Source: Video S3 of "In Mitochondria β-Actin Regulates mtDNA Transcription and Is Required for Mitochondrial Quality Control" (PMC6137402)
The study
The authors compare mouse embryonic fibroblasts from wild-type (WT, β-actin +/+) and knockout (KO, β-actin −/−) embryos, and ask whether β-actin has a role in mitochondria.

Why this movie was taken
It belongs to the tests of mitochondrial stress. Living cells were stained with MitoTracker Deep Red, a mitochondrial dye that the authors use because it accumulates regardless of membrane potential; it is shown here in greyscale. MPP+, a complex I inhibitor, was then added to the medium at 2 mM, and imaging began immediately afterwards. Left panel: WT; right panel: KO. Both panels are treated; no untreated control is shown. The printed clock runs from 00:00 to 31:00, read as minutes:seconds; with about 125 frames this implies roughly 15 s per frame. Scale bars 15 µm. The WT panel is blank in the last frame; the reason is not stated, so this should not be read as a loss of signal. The movie was identified from file order, labels and timing.

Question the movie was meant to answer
Does the shape of mitochondria change during MPP+ treatment, and if so how and when, in WT and in KO cells?

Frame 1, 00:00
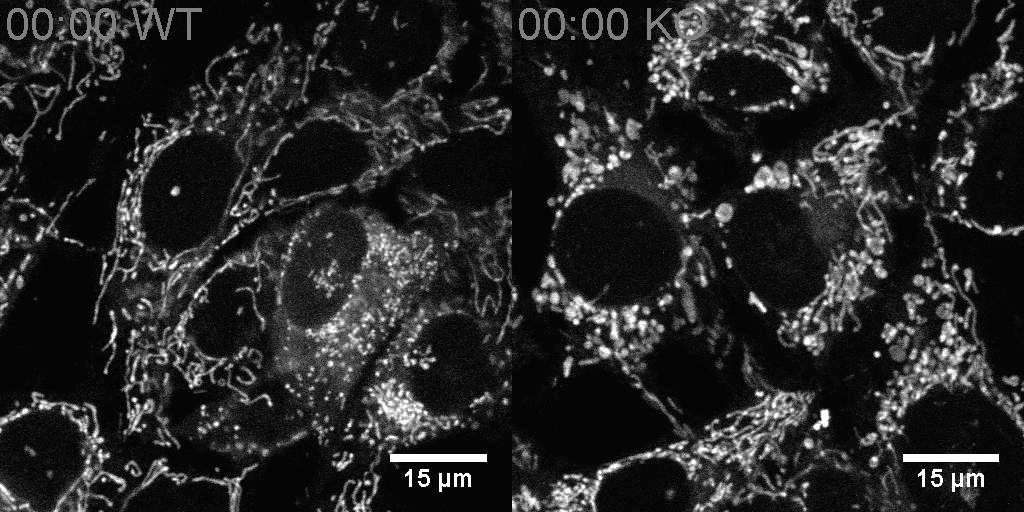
Mouse embryonic fibroblasts keep their mitochondria as a dynamic population: mitofusins and OPA1 join tubules, Drp1 divides them, and the cytoskeleton positions them. In other cells, actin assembling at ER contact sites helps Drp1 constrict the tubule. KO cells lack β-actin but probably retain other isoforms, chiefly γ-actin. MPP+ accumulates in energised mitochondria and blocks electron entry at complex I, so the experiment asks how each genotype's mitochondria hold or change shape as respiration is impaired.

Most WT cells start with healthy-looking networks, long thin tubules, some branched or looped, wrapping the largely unstained nuclei and running out into the cytoplasm. One WT cell in the middle of the group is already different: its mitochondria are small separate dots, and dye is diffuse through its cytoplasm and nucleus, suggesting prior stress or damage; its neighbour at lower right also holds crowded short pieces.

KO cells are mixed. Many mitochondria around the two central nuclei are short, thick and rounded, some apparently swollen, while other cells and thin processes retain tubules. Because imaging began just after MPP+ was added, these differences probably predate the drug, although a very rapid effect cannot be excluded without an earlier frame. Each genotype must therefore be judged against its own start.

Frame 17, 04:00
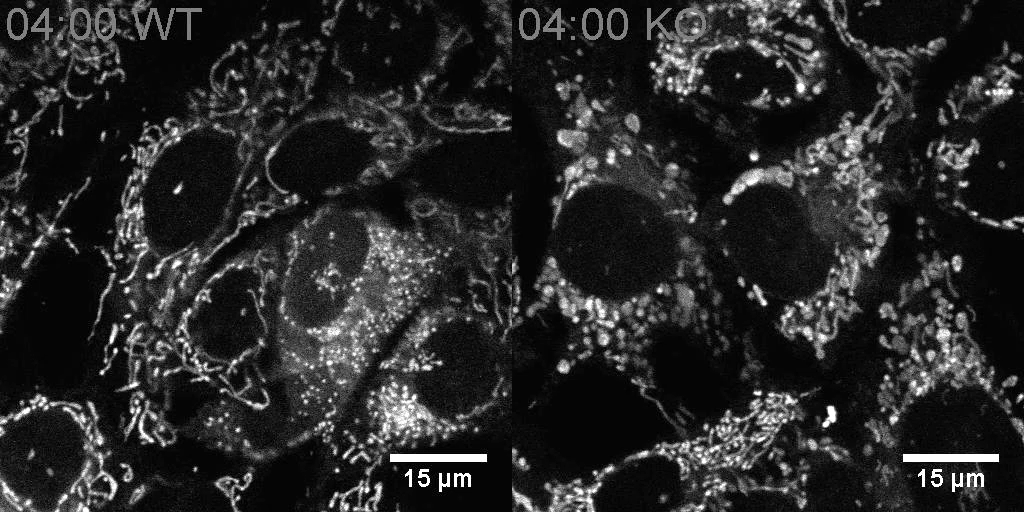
Mitochondria in both genotypes are beginning to lose their elongated form, more clearly in KO. In the KO cell on the right of the central pair, the fine tubular mesh beside the nucleus gives way to shorter, thicker, curled pieces, and the narrow cell below changes from slender threads to densely packed rods and dots. Fission would shorten tubules and matrix swelling would thicken them; both probably contribute as respiration falters. A third route is possible, because fibroblast tubules that lose membrane potential can shorten into spheroids without dividing [PMC5762872]. With no untreated control, imaging stress could also contribute.

Swollen KO mitochondria along the upper nuclear edge draw together by 04:00 into what looks almost like one thick sausage, although faint boundaries between bodies remain, so they are probably pressed together rather than fused. The nearby sphere stretches toward this chain, dims and touches its end at 03:45. In the next frame it is gone and a bright body lies at the end of the chain, so it may have joined it, slipped beneath it or left the focal plane.

Most WT cells still hold long tubules, though more are curled, hooked or beaded, including those around the lower-left nucleus. The already punctate WT cell keeps its shape, supporting damage that predates this interval.

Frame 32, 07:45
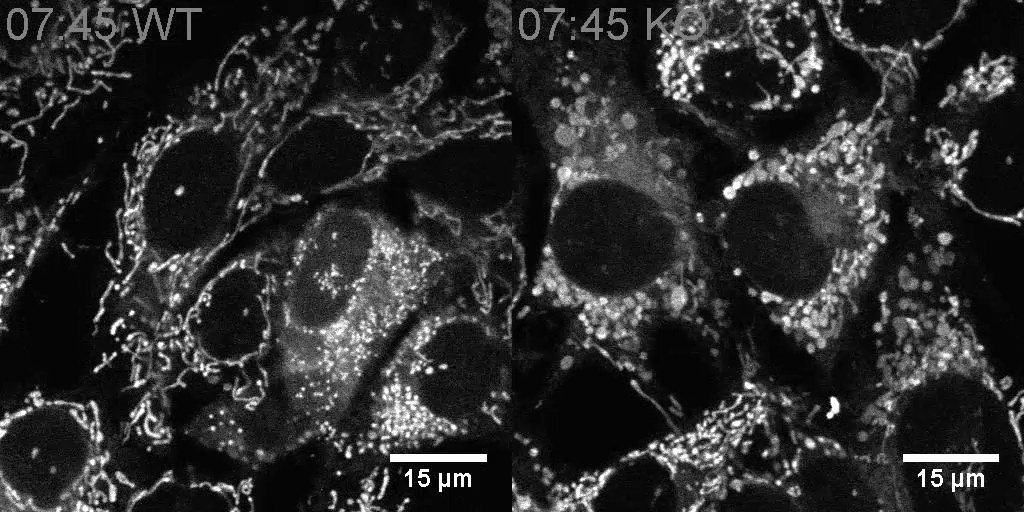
The KO mitochondria are moving from short, curled pieces to separate spheres, a change that points to matrix swelling as well as division. Above the left central nucleus, irregular bodies round up into smooth, paler balls while the surrounding cytoplasm brightens. Its nucleus, which holds no mitochondria, brightens as well, to roughly twice its starting level by 07:45, so dye is probably leaking from failing mitochondria rather than only blurring in from other focal planes. In its right neighbour, curled tubules become crowded rounded bodies below the nucleus, gradually rather than in one step.

The thick sausage in that cell shortens from about 05:15, and by 05:45 it is plainly a chain with a bright sphere at its end and smaller beads behind. It was therefore probably several adjacent mitochondria; lasting fusion looks unlikely. KO cells still differ: the narrow lower cell keeps many rods, and threads persist in thin processes.

WT tubules rearrange and some look shorter or hooked, especially beside the small central nucleus, but most cells remain clearly tubular. The punctate WT cell keeps its dots, with slightly more diffuse dye.

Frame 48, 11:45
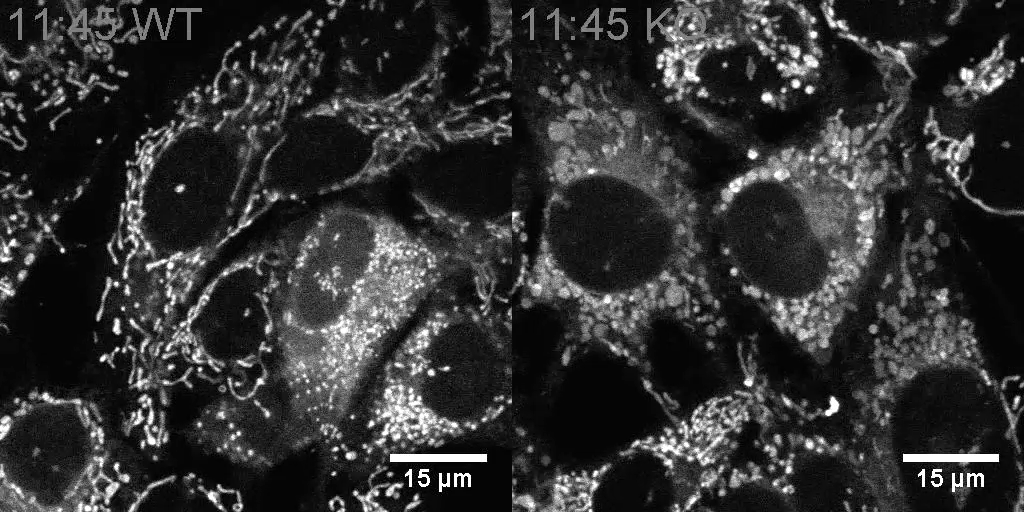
WT mitochondria are now dividing too, mostly without the swelling seen in KO. In the cell around the upper-left nucleus, and in the one at the far upper left, long threads gradually give way to separate short rods and beads that stay about as narrow as the original tubules. Division outpacing fusion probably explains this better than matrix swelling; in other cells a fall in membrane potential limits OPA1-dependent fusion, but nothing here reports potential. The cells around the small central and lower-left nuclei keep tubules and hooks, so the response is uneven. The crowded lower-right cell is an exception, since its short pieces already look rounder and somewhat wider than at the start.

In the right central KO cell, the last curled pieces beside and below the nucleus round up gradually into a tightly packed field of pale, wider spheres. Its nucleus brightens at the same time, so some of the dye is probably leaking out, although dilution in a swollen matrix could add to the paling. Its left neighbour keeps large spheres, with thin curved tubules still among them. Above the large lower-right nucleus, mixed beads and short pieces are also becoming pale spheres. Rods persist in the narrow lower cell and threads in thin processes, so even KO cells are not all at the same stage.

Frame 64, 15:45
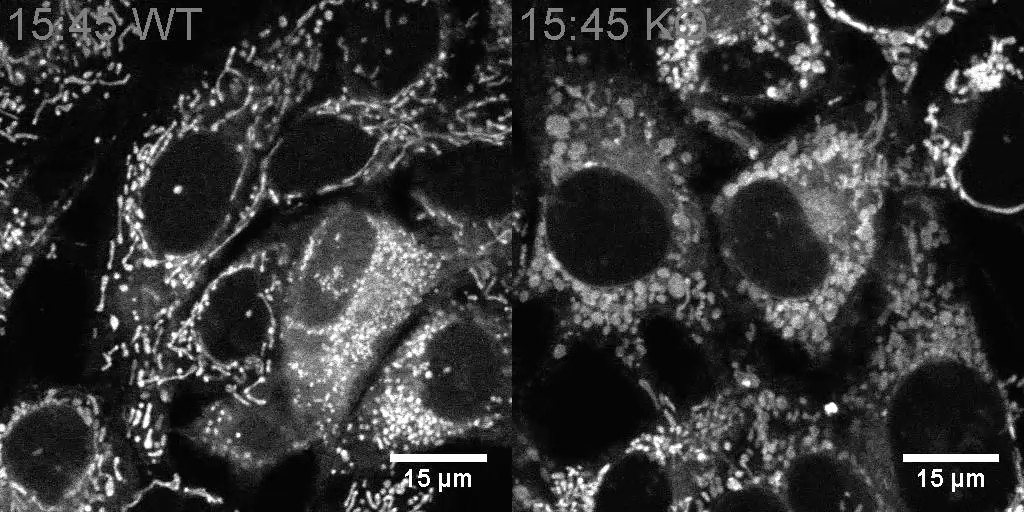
The KO cells that had resisted are now changing too. In the narrow lower cell, the dense rods gradually shorten and round up. Then, between about 15:00 and 15:45, those farthest from its nucleus abruptly pale, while those flanking the nucleus stay bright, so the change appears to start at one end of the cell. Local failure of inner membranes is a plausible cause, but this dye cannot prove it. The central pair stays spherical; their bodies shift and pack together without rebuilding a network. Diffuse dye in the right central nucleus peaks near 13:30 and then declines, so the release there is largely over. Threads persist beside the far-right nucleus.

WT mitochondria continue to divide. Around the small central nucleus, several loops and hooks give way to short pieces, and rods shorten further around the upper-left nucleus, while longer tubules remain beside the upper central one. Some WT cells also begin to swell: tubules around the lower-left nucleus thicken and break into rounder bodies, and the beads of the crowded lower-right cell widen while its nucleus brightens. That cell began already fragmented, which may have left it less reserve.

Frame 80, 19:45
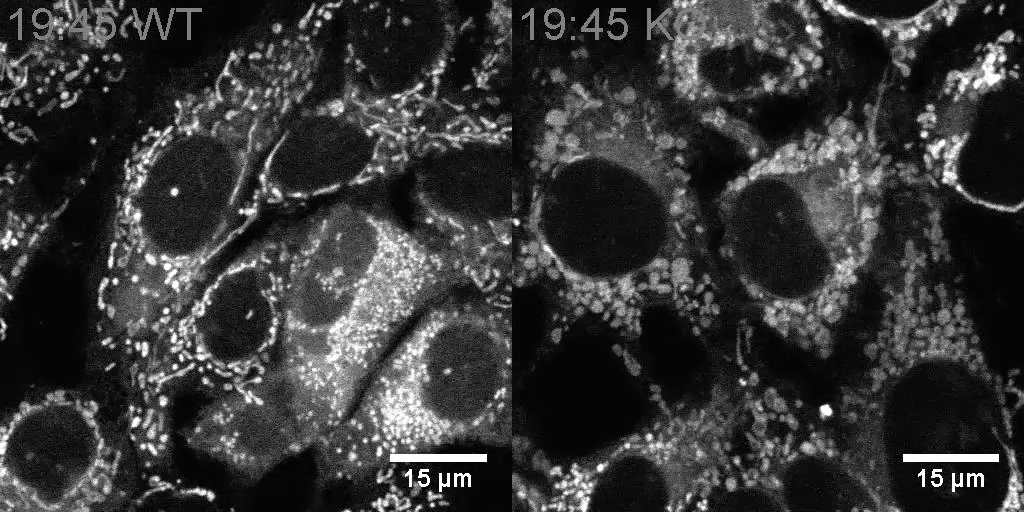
Matrix swelling is now probably joining division in more WT cells, and dye is escaping with it. The nucleus of the crowded lower-right cell brightens by about 40%, the steepest rise so far in WT, as its pieces become a packed field of distinct small spheres; the upper-left nucleus brightens too. Around that nucleus, narrow rods give way to shorter, rounder beads. One tubule just above it thins at a neck and separates into two pieces between 16:15 and 17:00, and they stay separate, so division is directly visible here. Mitochondria around the lower-left nucleus remain rounded. The small central nucleus keeps only short hooks and rods around much of its rim, but longer tubules survive along the upper central one, so WT cells still differ.

The KO central pair has reached a plateau, with large spheres jostling but persisting rather than fusing back into tubules, and its diffuse nuclear dye is falling. In the left cell, thin, partly branched tubules persist among swollen bodies, so mitochondria within one cytoplasm differ in their response. In the narrow lower cell, paling spreads toward the nucleus. Bright irregular pieces in the upper cell become more uniformly rounded. KO cells are therefore converging on swelling, although some threads remain beside the far-right nucleus.

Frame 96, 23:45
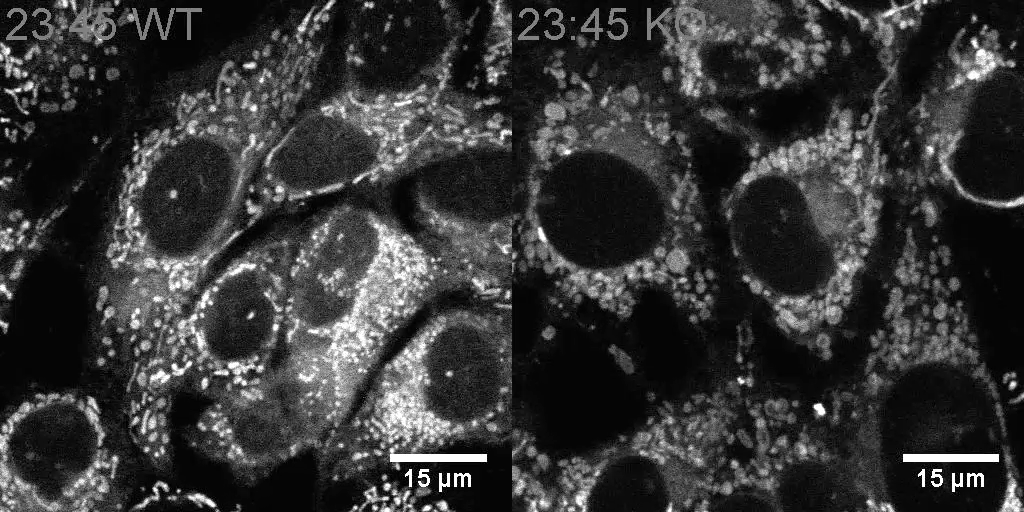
The WT cells that had kept tubules longest are now losing them, so WT is moving toward the state KO reached earlier. Beside the upper central nucleus, much of the dense tubular mesh gives way to short rods and ovals, mostly between 21:30 and 23:00, although several long threads survive toward its right-hand neighbour and along the nuclear rim. Its nucleus brightens at the same time, to a peak near 23:00, while thin threads stay sharp, so dye leaving the organelles explains the haze better than a focus shift. In the lower-right cell, nuclear dye peaks near 20:15 and is already falling, so each cell's release is brief. Around the upper-left nucleus, beads become wider, paler ovals, as expected if swelling follows division; the small central nucleus also has fewer hooks and rods along its rim.

The KO central pair holds its plateau: spheres shift without rebuilding a network. Above the left nucleus, a swollen mitochondrion repeatedly curls and reorients, so these organelles remain mobile and deformable, by transport or passive jostling. In the narrow lower cell, the mitochondria next to the nucleus have now paled too, about five minutes after those at its far end. Bright clumps above the far-right nucleus start to pale from about 22:30, though a thread persists below it.

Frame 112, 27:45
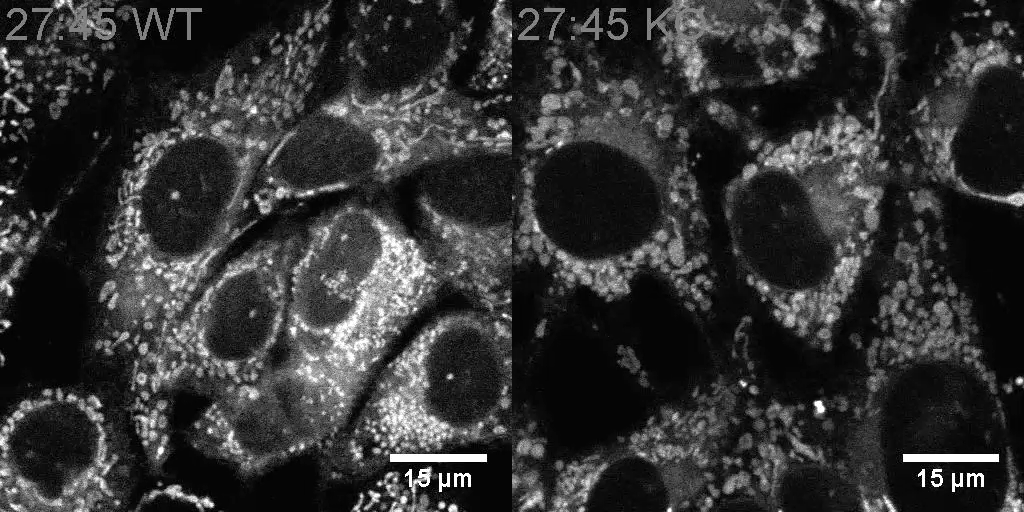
More WT mitochondria swell and release dye, but the diffuse dye does not last. Around the small central nucleus, the last bright hooks and rods become paler, rounded bodies, and the nucleus brightens to a peak near 25:30, then fades by 27:45. Its nucleolar spot stays sharp, so dye leaking from failing mitochondria fits better than a focus shift. The upper central and lower-right nuclei are already fading, as expected if released dye leaves the cell or bleaches.

Some WT mitochondria between the upper-left and upper central nuclei now have pale centres. Above the upper-left nucleus, one hooked tubule folds and broadens into an oblong body with a paler centre. These may be doughnuts, formed when a tubule's ends fuse, or dented spheroids: in uncoupled fibroblasts most apparent rings had no through hole and formed without fusion or division [PMC5762872]. Long thin threads persist right of the upper central nucleus.

The KO central pair stays swollen. Its large spheres persist and jostle, some looking irregular where they cluster, with no network rebuilt. Bright clumped mitochondria above the far-right nucleus lose roughly half their brightness and become a paler, hazier crowd, so this slower cell is joining the others; part of the blur may be focus. A thread persists in the process beside the central pair.

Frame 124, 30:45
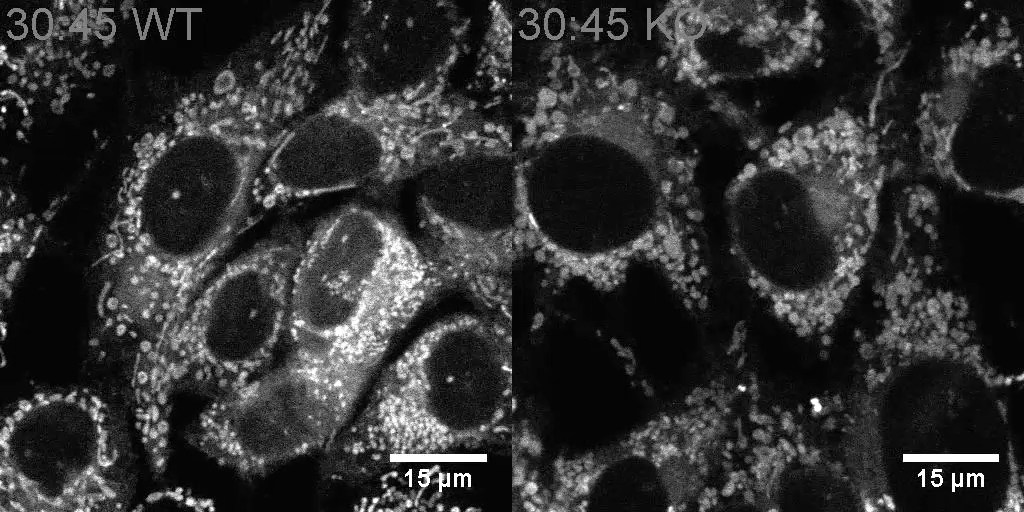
WT mitochondria are still rounding up, while KO mitochondria remain on their plateau. Between the upper-left and upper central WT nuclei, and in the process running down beside the lower-left cell, more bodies become short ovals or rings with pale centres. The oblong body above the upper-left nucleus, once a hooked tubule, rounds into a clear ring about 3 µm across by 30:30. A tubule curling up and meeting its own end would make a true doughnut, but a single tubule shortening into a dented spheroid would look the same, and electron microscopy would be needed to tell. Tubules right of the upper central nucleus are fewer and shorter, but some survive. Diffuse dye in the central nuclei keeps falling, so the release there is past its peak, while the mitochondria keep their new shapes.

In the left central KO cell, large spheres persist and shuffle beside thin tubules; a ring-like grouping beside the nucleus soon breaks up, probably chance packing rather than fusion. No network returns.

Over this movie, both genotypes go from tubules toward spheres, the central KO cells earlier and KO overall with larger bodies. KO also began more fragmented, and without untreated controls the drug's share remains unproven.

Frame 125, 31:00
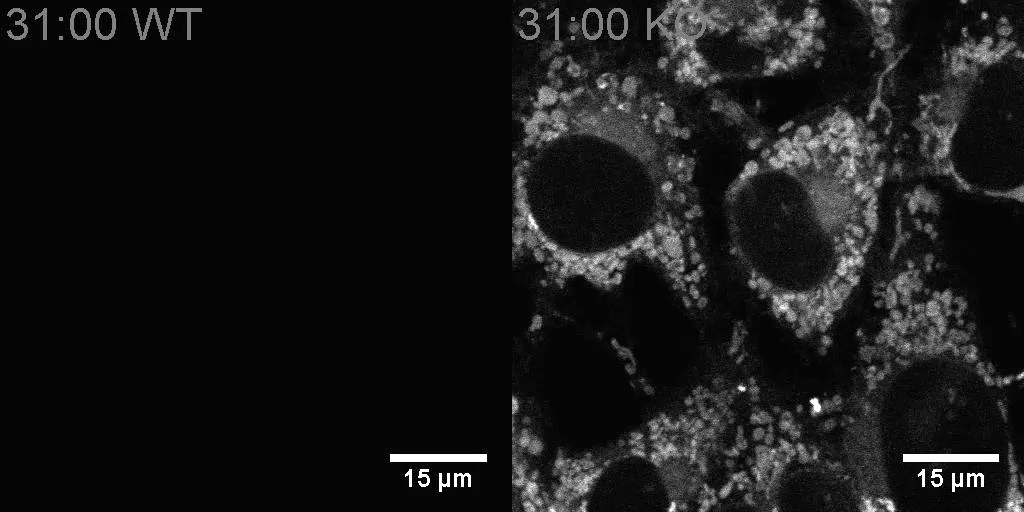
KO mitochondria stay on their swollen plateau over these last 15 seconds. The central pair's spheres remain packed around their nuclei and only shuffle, with no return of a network. The thread in the process beside the right central cell, unbranched at its lower end at 30:45, now ends in a fork whose new arm lies where a short separate rod had been. The rod may have swung round and touched or fused with the thread, or a branch may have come into focus; a single frame cannot decide. Either way, a surviving tubule remains mobile and flexible late in treatment. Small brightness differences around the left nucleus are too brief to read as dye uptake or loss.

WT has no data in this frame, so its last evidence is 30:45, when many mitochondria were short ovals or rings and some tubules survived. Whether WT cells would later match KO swelling, or either genotype recover, cannot be judged from this movie.

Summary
Fibroblast mitochondria keep their form by balancing fusion, division, cytoskeletal support and control of matrix volume. MPP+ should impair respiration at complex I and so disturb that balance. At 00:00 most WT cells hold long tubules, although one is already punctate and another crowded with short pieces; KO cells mix tubules with short, swollen bodies. By 04:00 KO tubules shorten and curl, and by 07:45 many have become paler spheres, suggesting division plus matrix swelling. The central KO pair is largely spherical by 11:45, with a few tubules left in one cell, and then shuffles without rebuilding a network. Several WT cells fragment by 11:45 into rods that are still narrow. Rounding begins in some by 15:45 and spreads, and by 27:45 many WT mitochondria are ovals or rings. Dye escapes into cytoplasm and nucleus in one brief episode per cell: nuclear dye peaks near 07:45 and 13:30 in the KO pair, but between about 19:30 and 25:30 in most measured WT cells, then fades. Some tubules survive in WT at 30:45 and in KO at 31:00.

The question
Yes, shape changes in both genotypes, from tubules towards short pieces and spheres. KO changes visibly by 04:00 and strongly by 07:45, with large spheres persisting to 31:00, though one KO cell pales only after 22:30. WT is still mostly tubular at 07:45, fragments from about 11:45 and rounds widely between 15:45 and 27:45, generally with smaller bodies: the width exceeded by the largest tenth goes from about 1.1 to 1.5 µm in WT and from 1.5 to 2.0 µm in KO, so WT ends near where KO began. The movie answers when and how shape changes clearly for these fields, but answers the effect of MPP+ only partly. KO began more fragmented, each genotype has one field, and no untreated control excludes imaging stress. It cannot show that β-actin loss directly causes the earlier response, and WT has no data at 31:00.

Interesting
1. In several WT cells, narrow rods (11:45) precede wider ovals and rings (27:45), and one tubule visibly divides at 16:15–17:00, while another hooked tubule becomes a ring by 30:30. I am moderately sure of the order. Uncoupled fibroblast mitochondria can form ring-like, dented spheroids without division [PMC5762872], so division and rounding may be separable. Drp1 inhibition with a matrix marker, untreated controls and electron microscopy would test this.

2. Mitochondria in one cell respond at different times. In the narrow KO cell, those far from the nucleus pale at about 15:00–15:45 and those beside it only by about 20:00–21:00, and tubules persist among spheres in the left central KO cell. The delay is clear; local differences in membrane potential, MPP+ uptake, calcium or ER contact are guesses. Potential, calcium and ER reporters imaged together could test them.

3. Beside the indented side of the right central KO nucleus, a hazy zone stays largely free of resolved mitochondria from 00:00 to 31:00, while they swell around it; its left neighbour has a similar zone. It may be the Golgi and centrosome region, with dye bound to its membranes. The zone is clear, its identity uncertain; Golgi and centrosome markers would test it.

